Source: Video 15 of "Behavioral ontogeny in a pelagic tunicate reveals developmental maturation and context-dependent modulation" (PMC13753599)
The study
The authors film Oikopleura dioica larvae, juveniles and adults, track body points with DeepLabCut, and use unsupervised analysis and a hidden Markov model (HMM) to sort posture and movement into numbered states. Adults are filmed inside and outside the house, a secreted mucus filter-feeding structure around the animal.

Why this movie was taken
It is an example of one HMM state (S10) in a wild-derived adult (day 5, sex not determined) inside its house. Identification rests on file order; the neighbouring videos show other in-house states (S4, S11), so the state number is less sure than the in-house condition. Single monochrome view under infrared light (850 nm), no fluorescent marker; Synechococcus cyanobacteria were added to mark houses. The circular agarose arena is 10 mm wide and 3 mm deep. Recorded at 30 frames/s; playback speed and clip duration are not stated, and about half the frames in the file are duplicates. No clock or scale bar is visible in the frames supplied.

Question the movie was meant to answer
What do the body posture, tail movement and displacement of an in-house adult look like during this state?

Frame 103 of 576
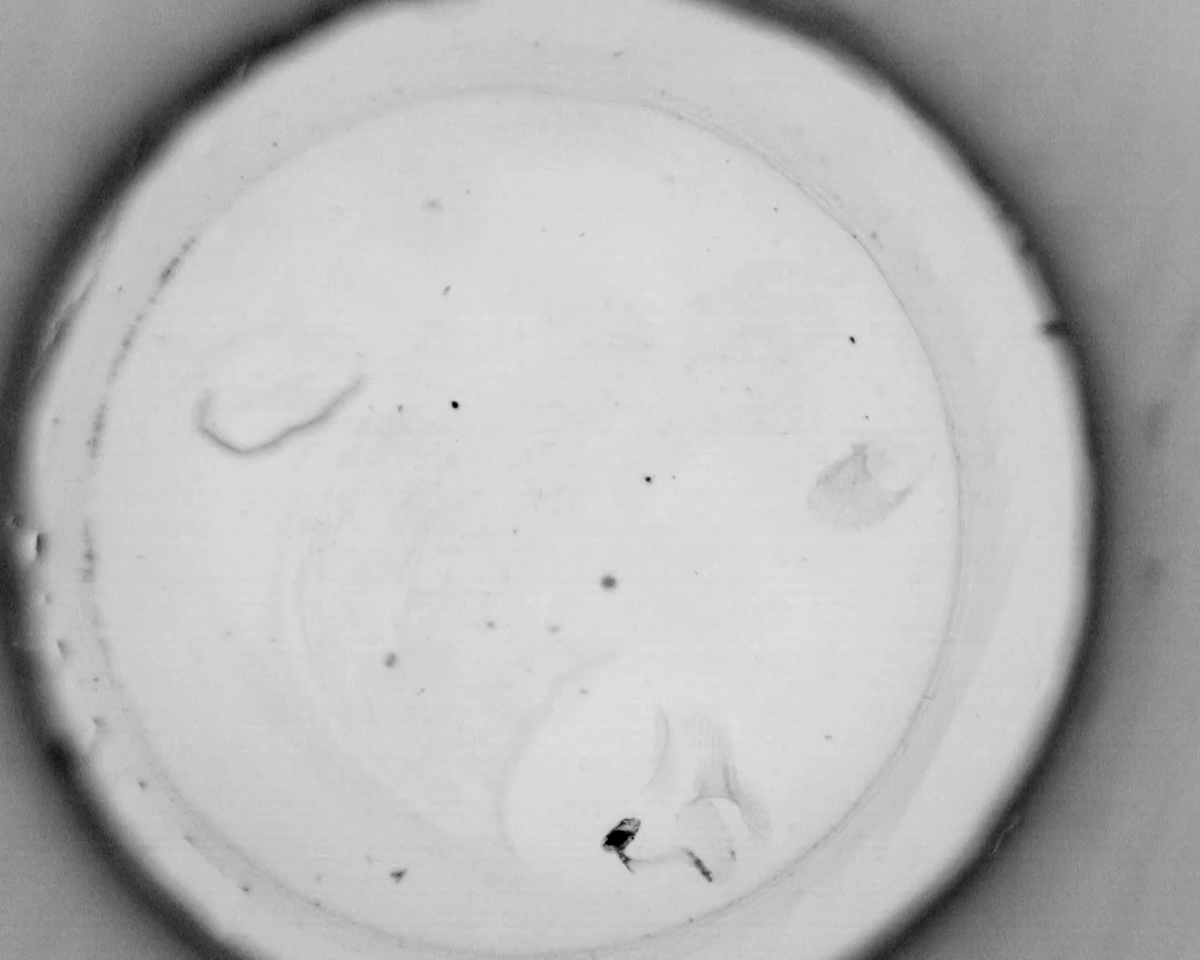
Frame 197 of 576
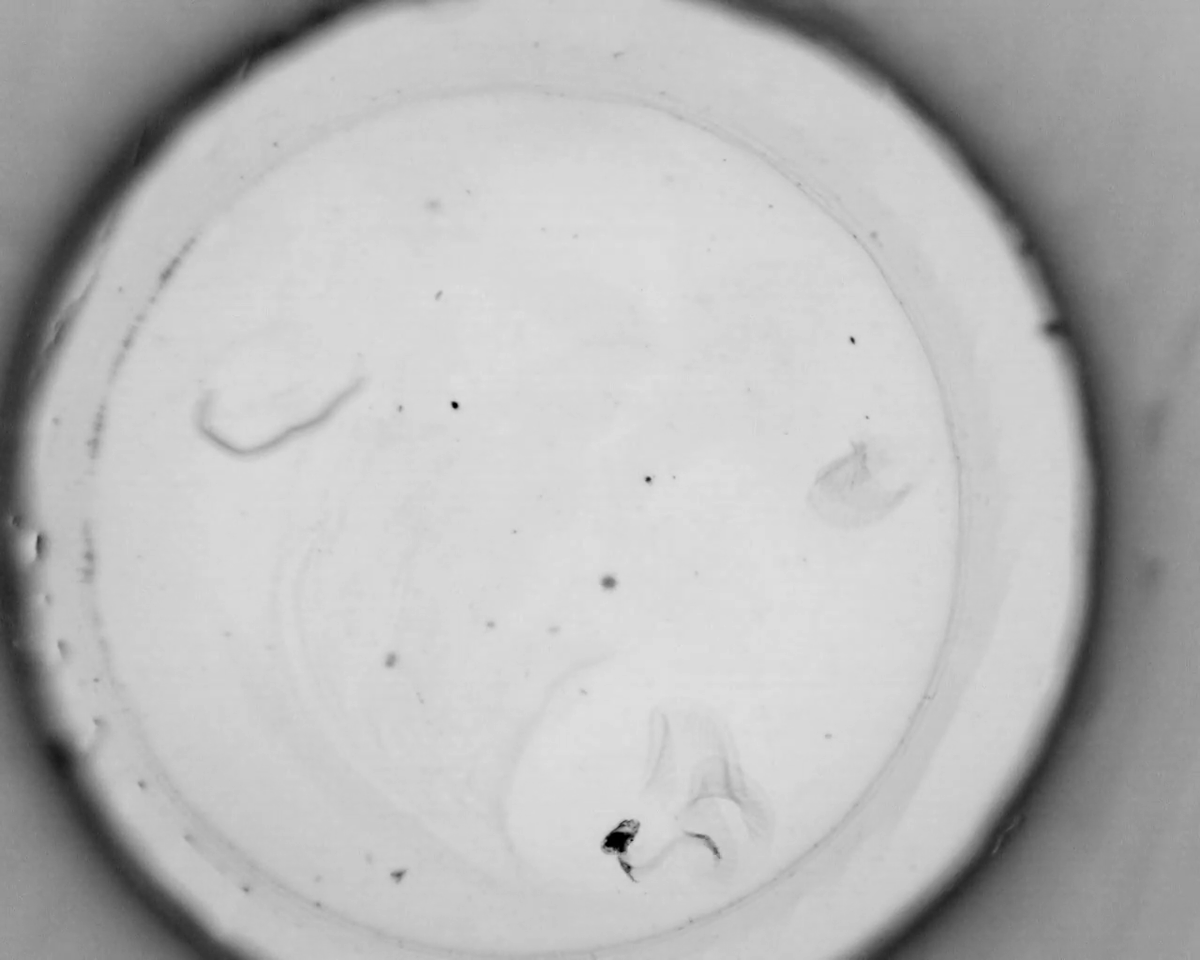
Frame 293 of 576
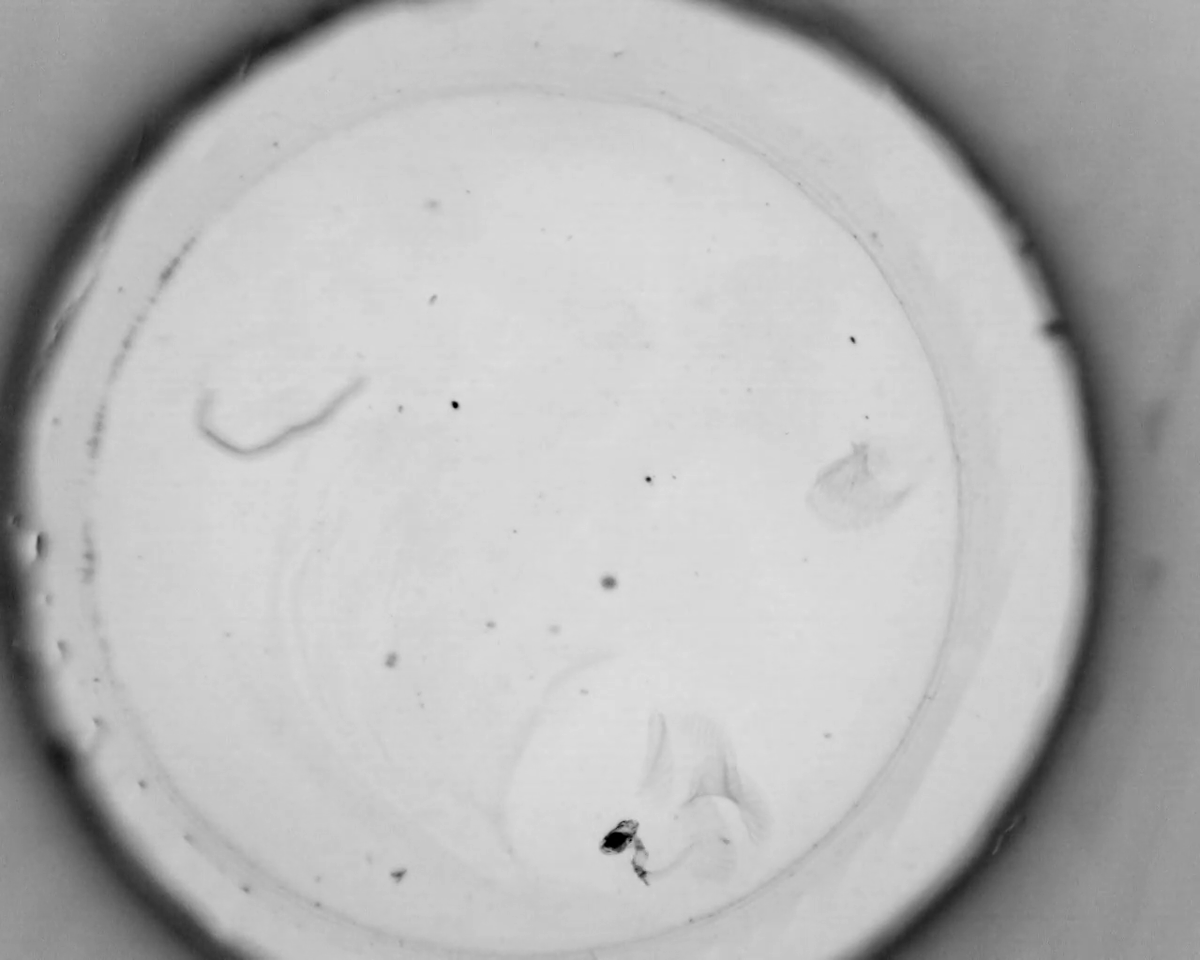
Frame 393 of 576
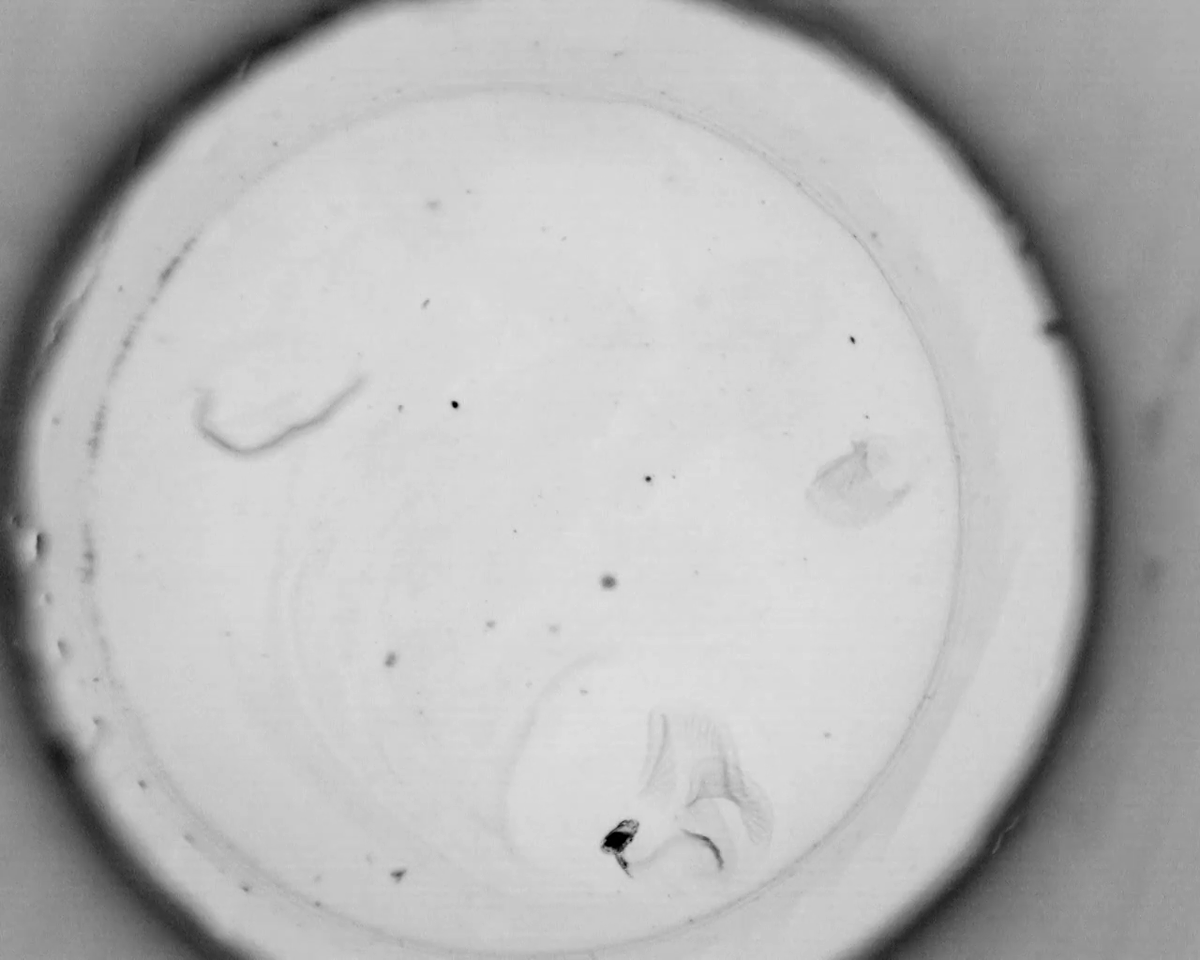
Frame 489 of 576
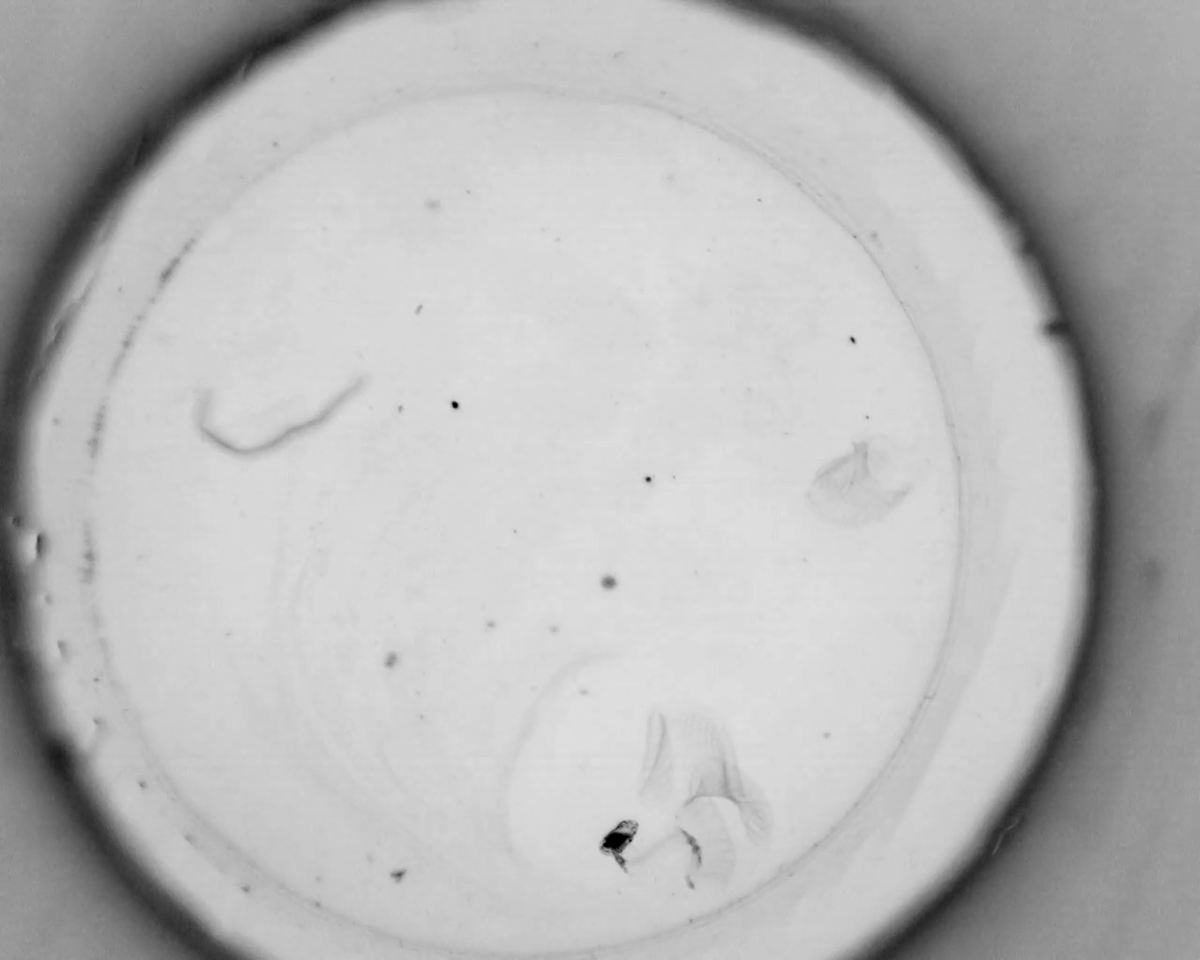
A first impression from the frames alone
Intervals between altered strokes fall into two groups, about 23-36 and about 68-77 frames, as if a slow clock skips a tick. Frames (event times from the notes, matching trunk bumps in the kymograph): about 75, 102, 137, 207, 283, 313, 342, 373, 397, 421, 453, 476, 507, 575. Ten intervals are 23-35 frames and three are 68-76 (137-207, 207-283, 507-575), with none between. The long group is roughly twice the short one, and each arrest is followed by a long interval. Inference: a slow neural rhythm may sit on top of the beat, with an arrest costing about one tick, or the animal may respond to house pressure crossing a threshold, reset by an arrest. The 137-207 gap precedes an arrest, so a refractory effect alone is not enough. Thirteen intervals are few.

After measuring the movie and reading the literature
Regular altered tail strokes shift the feeding filter
While pumping water through its mucus house, this small planktonic tunicate makes an altered tail stroke roughly every 24-37 video frames, each time shifting its feeding filter, but the occasional longer waits do not behave like exact skipped ticks of a clock.

Two tests the larger claim needs are missing. Pressure and flow were not measured, and the out-of-house control failed because the tracker lost the animal. What follows is about timing and movement, not cause.

An appendicularian in its house beats its tail to push water through a mucus filter. In this clip a beat of about 6 frames is interrupted by altered strokes. Automatic trunk and tail measures recovered 13 of 14 listed events; the last is cut by the end of the clip but is supported. Frames around 206 and 283 show the changed tail curve directly.

The spacing is as reported: 10 of 13 intervals are 24-37 frames and 3 of 13 are 68-77. The empty gap is unlikely under simple one-peaked models, but the test was post hoc and from one animal, and faint peaks inside the long gaps are not fully excluded.

The "skipped tick" does less well. The ratio is 2.47, not 2. The first 74 event-free frames are another long wait, so 2 of 4 long waits follow no visible arrest. In mmc24, the second recording, a 90-frame wait precedes a brief arrest and an ordinary 28-frame wait follows it; a 44-frame wait falls in the supposed gap. Overall a long wait follows 2 of 3 testable arrests.

The reader missed that the feeding filter moves. It swings the same way after 13 of 13 events, beyond all 174 control windows, and recovers slowly, most slowly after full arrests. In mmc24, 14 of 16 intervals are 22-32 frames, and trunk and one filter region move together. Tail posture there is clearly unusual at only 6-11 of 15 jolts, depending on the cut-off.

Partial relaxation of the inflated filter is the likeliest reading, but evidence is mixed. Jump size follows the preceding wait in mmc24 and not in the main movie; the two waveforms differ; the mmc24 trunk drifts even while the tail is still. Passive dragging cannot be excluded, and a fixed pressure trigger fits poorly.

The source text, legends and Figures S5, S7-S9 that I examined do not report this timing. PMC10688231 already describes periodic arrests that depressurise and re-inflate the house. What remains new is the timing of short altered strokes and their coupled filter swing in one adult, with a similar rhythm in one other recording. Long full-rate recordings with flow tracers are needed.

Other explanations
1. Slow neural clock skipping a tick, an arrest costing one tick: about 10%. For: short-interval CV 0.15; empty gap; 2 of 2 main-movie arrests followed by a long wait. Against: ratio 2.47; 2 of 4 long waits follow no arrest in view; mmc24's brief arrest at 217-221 is followed by an ordinary 28-frame wait, and its 90-frame wait comes before that arrest; a 44-frame wait lies in the empty zone, though a jolt near 383-392 may split it.
2. Fixed pressure threshold reset by arrest: about 10%. For: slow filter recovery after arrests. Against: the filter sits near plateau for long stretches before 75 and 206 without an event, and no jump/wait correlation in the main movie. Baseline drift weakens this test.
3. Passive dragging of trunk and filter by a spontaneous odd stroke, no pressure release: about 15%, not separable here.
4. Beat counting versus elapsed time: not separable, because the beat is nearly constant.
5. Drift of state: two of the long waits (1-75, 138-206) fall in the first 206 frames; afterwards 8 of 8 complete intervals not following an arrest are 24-31. Could explain part of the two groups.
6. Artefact (repeats, aliasing, camera motion): under 3%; consecutive frames show smooth waves.

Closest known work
Nearest: PMC10688231 (opened), O. dioica peristaltic pumping. It describes beating punctuated by periodic tail arrests; the tail leaves the attachment pads, the house depressurises, flow reverses, the filter relaxes, and beating re-inflates it. Its Figure 5 shows an arrest with resumption by 0.30 s. Beats of 2.96/s at 5 C and 6.49/s at 15 C make about 5/s here ordinary, if playback is 30 fps. Left as new: timing of short altered strokes, each with a filter swing, between full arrests. Passages read give no interval distribution.
PMC5576645 (opened by search terms): particle shape and grazing; no arrest timing found. PMC3818322: abstract only, not opened; feeding model. PMC5966597: not available. Older house-flow papers (Flood; Morris and Deibel; Bochdansky and Deibel) could not be read, so novelty is limited to what was searchable.

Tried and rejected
Duplicate frames: none. Hidden events in long gaps: only marginal peaks. Trough depth predicting the next wait: rho 0.51, p 0.07; 0.37, p 0.27 without arrests, not accepted. mmc12 spectrum: weak peaks at 35-43 frames late, possibly aliased. House-outline motion: mostly noise except at full arrests. Out-of-house control: first failed for memory, then tracking failed, so its autocorrelation is not used. mmc24 tail novelty: jolts at 217 (-0.0), 311 (1.1) and 267 onward vary; 2 of 15 fall below the control median of 1.5.

